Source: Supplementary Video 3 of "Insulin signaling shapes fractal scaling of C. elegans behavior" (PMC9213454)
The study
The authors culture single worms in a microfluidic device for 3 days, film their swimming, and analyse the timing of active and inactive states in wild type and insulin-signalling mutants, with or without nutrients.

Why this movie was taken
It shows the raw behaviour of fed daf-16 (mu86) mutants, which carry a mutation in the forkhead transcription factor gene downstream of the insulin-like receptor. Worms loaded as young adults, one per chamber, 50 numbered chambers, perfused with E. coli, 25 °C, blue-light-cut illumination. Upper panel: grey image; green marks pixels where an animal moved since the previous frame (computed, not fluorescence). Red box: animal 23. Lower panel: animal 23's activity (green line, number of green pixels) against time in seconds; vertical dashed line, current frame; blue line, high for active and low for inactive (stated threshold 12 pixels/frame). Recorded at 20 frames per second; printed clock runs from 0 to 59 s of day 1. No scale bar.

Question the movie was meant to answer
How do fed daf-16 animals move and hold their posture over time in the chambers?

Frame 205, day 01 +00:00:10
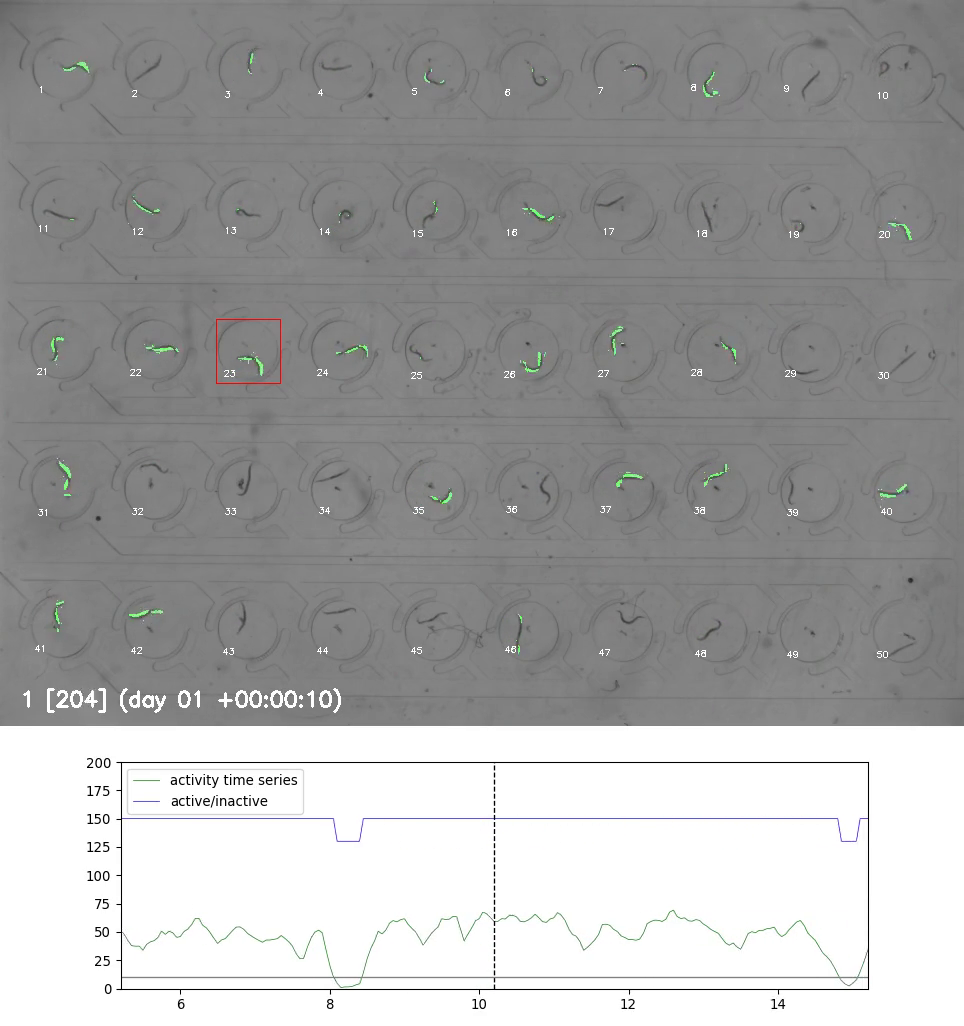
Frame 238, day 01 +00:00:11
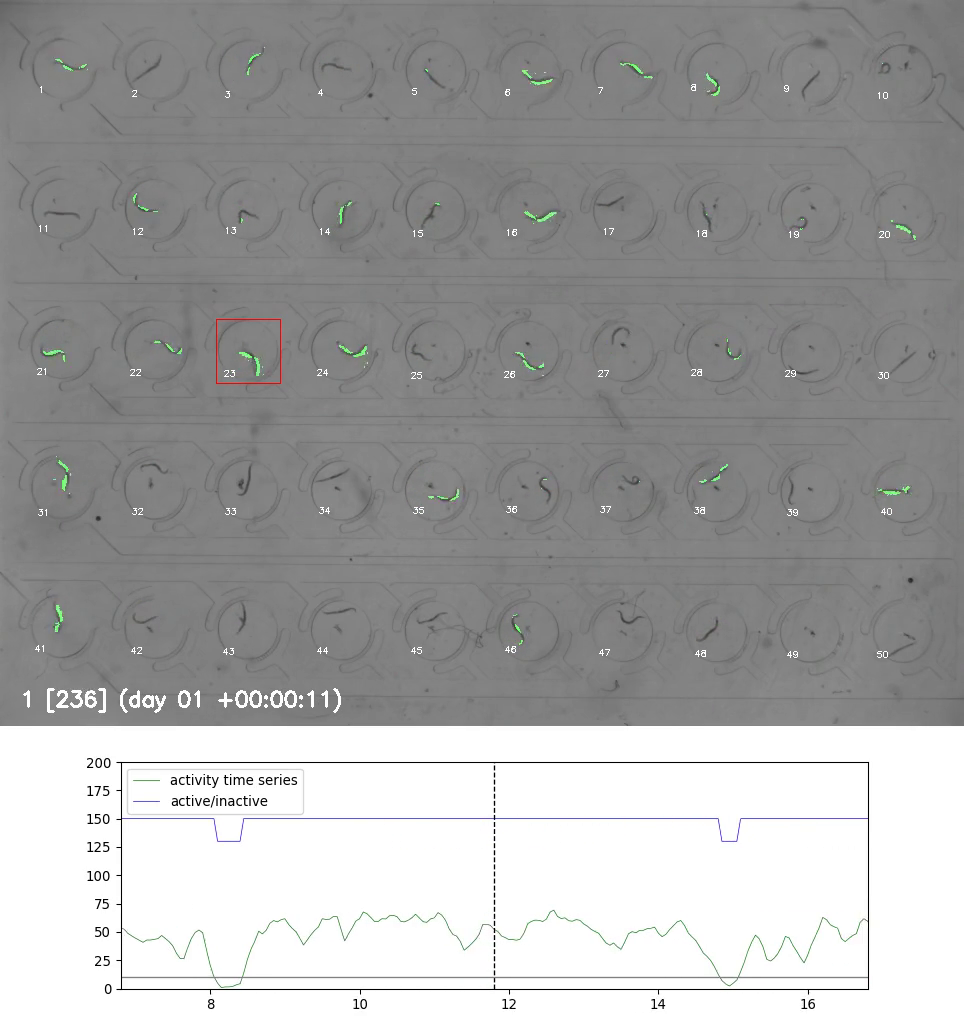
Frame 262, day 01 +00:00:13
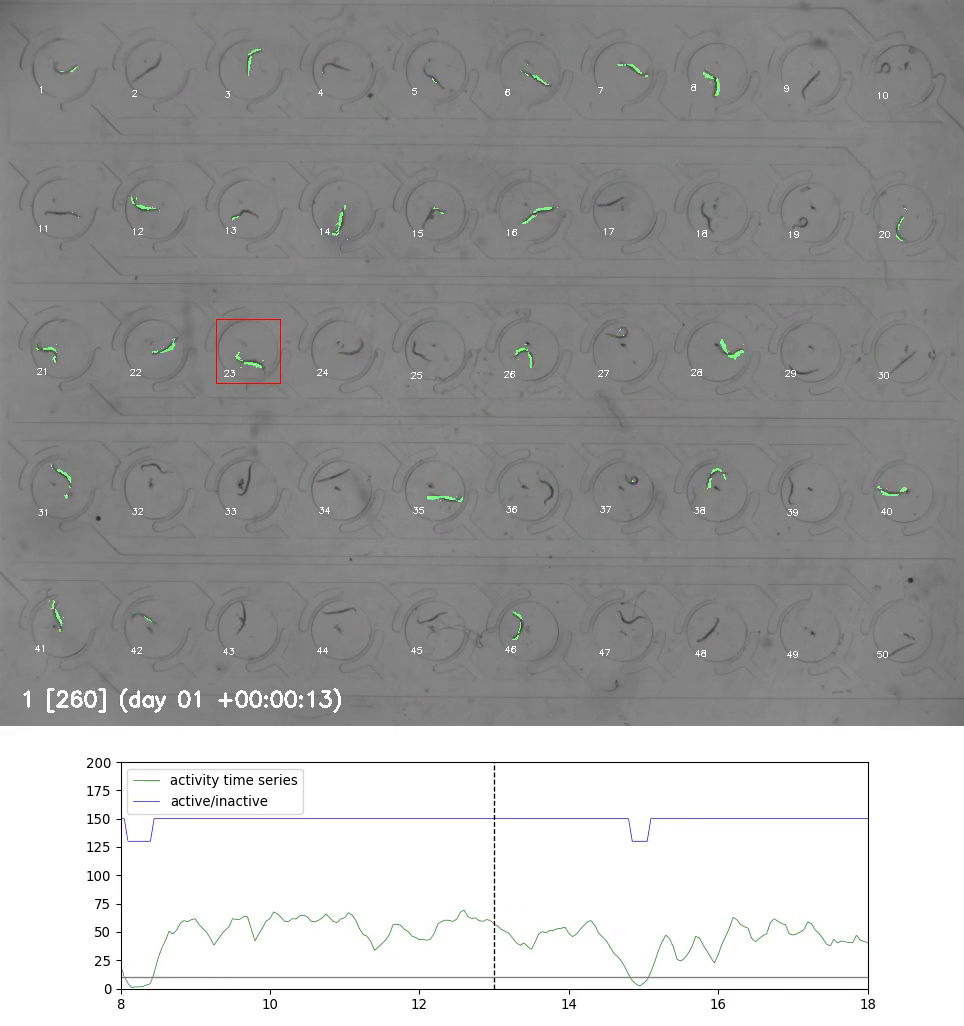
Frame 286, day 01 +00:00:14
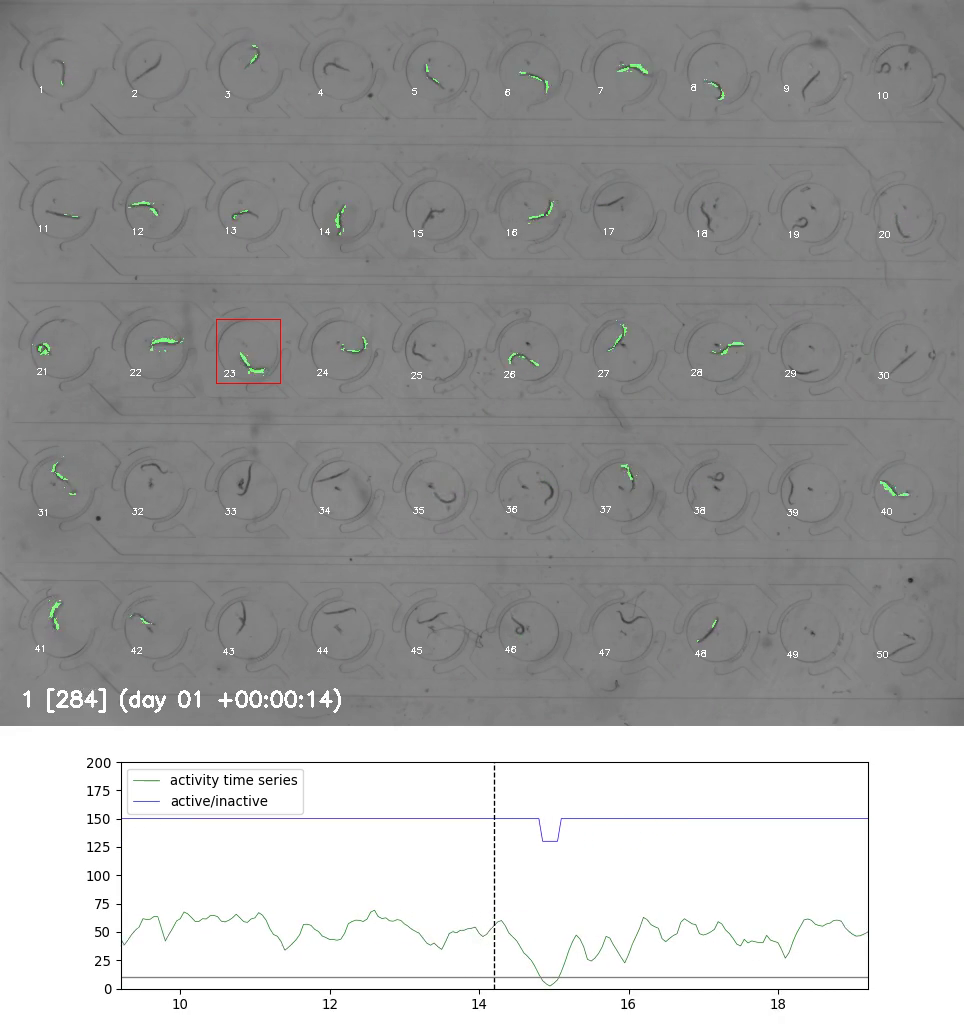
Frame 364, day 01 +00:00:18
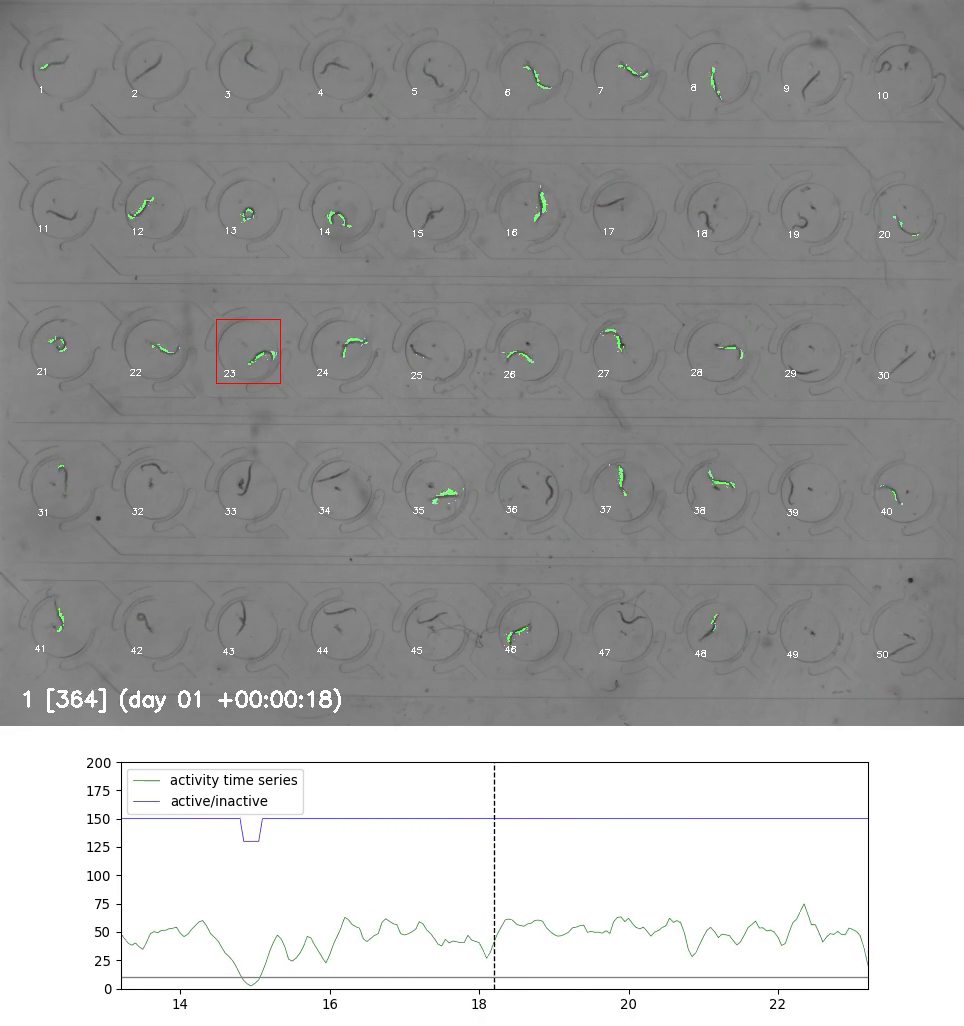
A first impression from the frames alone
Deep dips in one swimmer's motor drive recur at fairly regular intervals. The trace falls below about 20 pixels near 8.2, 14.9, 23.3 (start of the long stop), 39.2, 48.8, 56.1 and 62.8 s. Measured from the end of the long stop (28.7 s), the intervals are roughly 6.8, 8.4, 10.5, 9.6, 7.3 and 6.6 s. This is narrower than expected from random, memoryless stops. Inference: a refractory period or slow inhibitory rhythm of about 7-10 s may modulate swimming, with full stops and near-stops as deep and shallow versions of one event. There are only six intervals from one animal, the depth cutoff was chosen after seeing the trace, and shallower dips to about 28 pixels were excluded.

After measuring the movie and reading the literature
A worm's swimming pauses only look evenly spaced
One swimming worm's activity drops about every 7-10 seconds, but the even spacing needs true pauses in a bent posture to be counted together with split-second dips, and finding a few such regular worms among 82 in three movies is what chance would give.

First, what limits this verdict: the decisive test, multi-hour traces of this animal, could not be run, and one result goes against me. Animal 23 is itself unusually regular: shuffling its trace while scanning every cutoff gives p between 0.002 and 0.012.

The dips are real. Counted green pixels follow the printed trace, and the worm can be seen stopping. But they are not one kind of event. In the three short full stops the worm holds a bend for 0.40-0.45 s; the stop at 23 s lasts over five seconds. In the two near-stops, at 39.2 and 56.1 s, activity is low for only 0.05-0.10 s and the body is nearly straight. That these are passing moments of a stroke is inference from two events. The seventh dip, at 62.7 s, lies beyond the filmed frames.

The even spacing depends on pooling them. Between 18 and 28 pixels gap variation is mostly 0.2-0.27; at lower and higher cutoffs it is about 0.5-1.1. The four gaps between states marked inactive are 6.4, 8.2, 19.9 and 13.9 s, compatible with random timing (p = 0.13).

Is it a property of swimmers? My first population test could not see animal 23's own pattern, so I replaced it. The new test detects animal 23 and 14 of 14 injected rhythms. It finds 6 of 82 animals nominally regular across three movies, where chance gives about four (p = 0.23). Among so many animals, one as regular as animal 23 is not surprising. Four of the other five have gaps mostly of 4-12 s, which leans towards the idea; the fifth has 1.5 s gaps.

A refractory period predicts few short gaps. Instead, gaps under 2 s exceed random placement within the same animals in 9 of 9 movie-by-depth tests, and 6-11 s gaps are never in excess. A small rise in daf-2 hazard at 6-8 s rests on 5-7 events. So dips cluster, in the 82 or fewer animals counted, over one minute each.

The paper names the bent pauses 'posing' and lists them for this animal at 8, 15 and 48.5 s only. It reports non-periodic activity; its daf-16 curve has a broad excess of long active states but no separate peak. The group's 2020 paper, the nearest other work, describes the same pauses and temporal clustering. RIS is a plausible, untested cause.

Conclusion: known pauses, correctly seen; a general rhythm is not supported. Regularity in this one animal is unproven and most likely chance.

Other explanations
1. General 7-10 s refractory period or inhibitory rhythm in swimmers (about 3%). Against: excess of gaps under 2 s in 9 of 9 tests, no excess of 6-11 s gaps in any. A refractory time of seconds is contradicted if all dips count as one event, as the claim proposes. For: a 5-6 s dead time would fit animal 23's six gaps alone.
2. Real regularity within active stretches of animal 23 or of a minority (about 20%). For: p 0.002-0.012 by shuffle. Against: full pauses alone irregular; needs near-stops of different posture; 6 of 82 is chance level; autocorrelation after 28.7 s is at most 0.17 (9.5 s) and -0.08 at 8 s. Cannot be decided from one minute.
3. Display, smoothing or compression artefact (about 2%). Against: pixels and plot agree, no whole-frame glitch was flagged in the main movie, and the worm is visibly still. The authors' moving average rounds brief dips but cannot create 7-10 s spacing. The daf-2 movie has a whole-field glitch near frames 237-247 that only adds counts.

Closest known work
Nearest: PMC9213454 (source, opened): the same animal, same three short full pauses, called posing; timing given as power law. PMC7478975 (same group, 2020; passages opened): brief motionless bent-posture pauses interrupt beating; timing described as multifractal, with temporal clustering; this matches the clustering I count and not a fixed interval. PMC6736843 (passages opened): RIS stops crawling while posture is kept; possible cause of posing, untested here. PMC2834598 (passages opened): longer quiescence bouts in liquid. PMC6834590 (abstract opening only): microfluidic-induced sleep. Left as new: nothing established; only the unproven near-regularity of one animal.

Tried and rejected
My first population test (0 of 20-22 daf-16 animals regular) was invalid as a negative: with its smoothing and depths it did not recover animal 23's own regularity (CV 0.9-1.1, or too few gaps). I replaced it with a depth-scanning shuffle test that recovers animal 23. Its first positive control used only deep dips (15 of 15); the new one mixes deep and shallow (14 of 14), injected into traces whose natural dips were removed, so it is easier than real data.
Also tried: exponential and shifted-exponential nulls, five merge times, 1 and 2 s block shuffles, autocorrelation, posture. First trace/pixel correlation failed on missing values, fixed in a check. Pixel counts match the plotted trace less well in wild type (best r 0.62) and daf-2 (0.40), so those comparisons are weaker. Multi-hour raw traces, the decisive test, and calcium imaging are unavailable here.

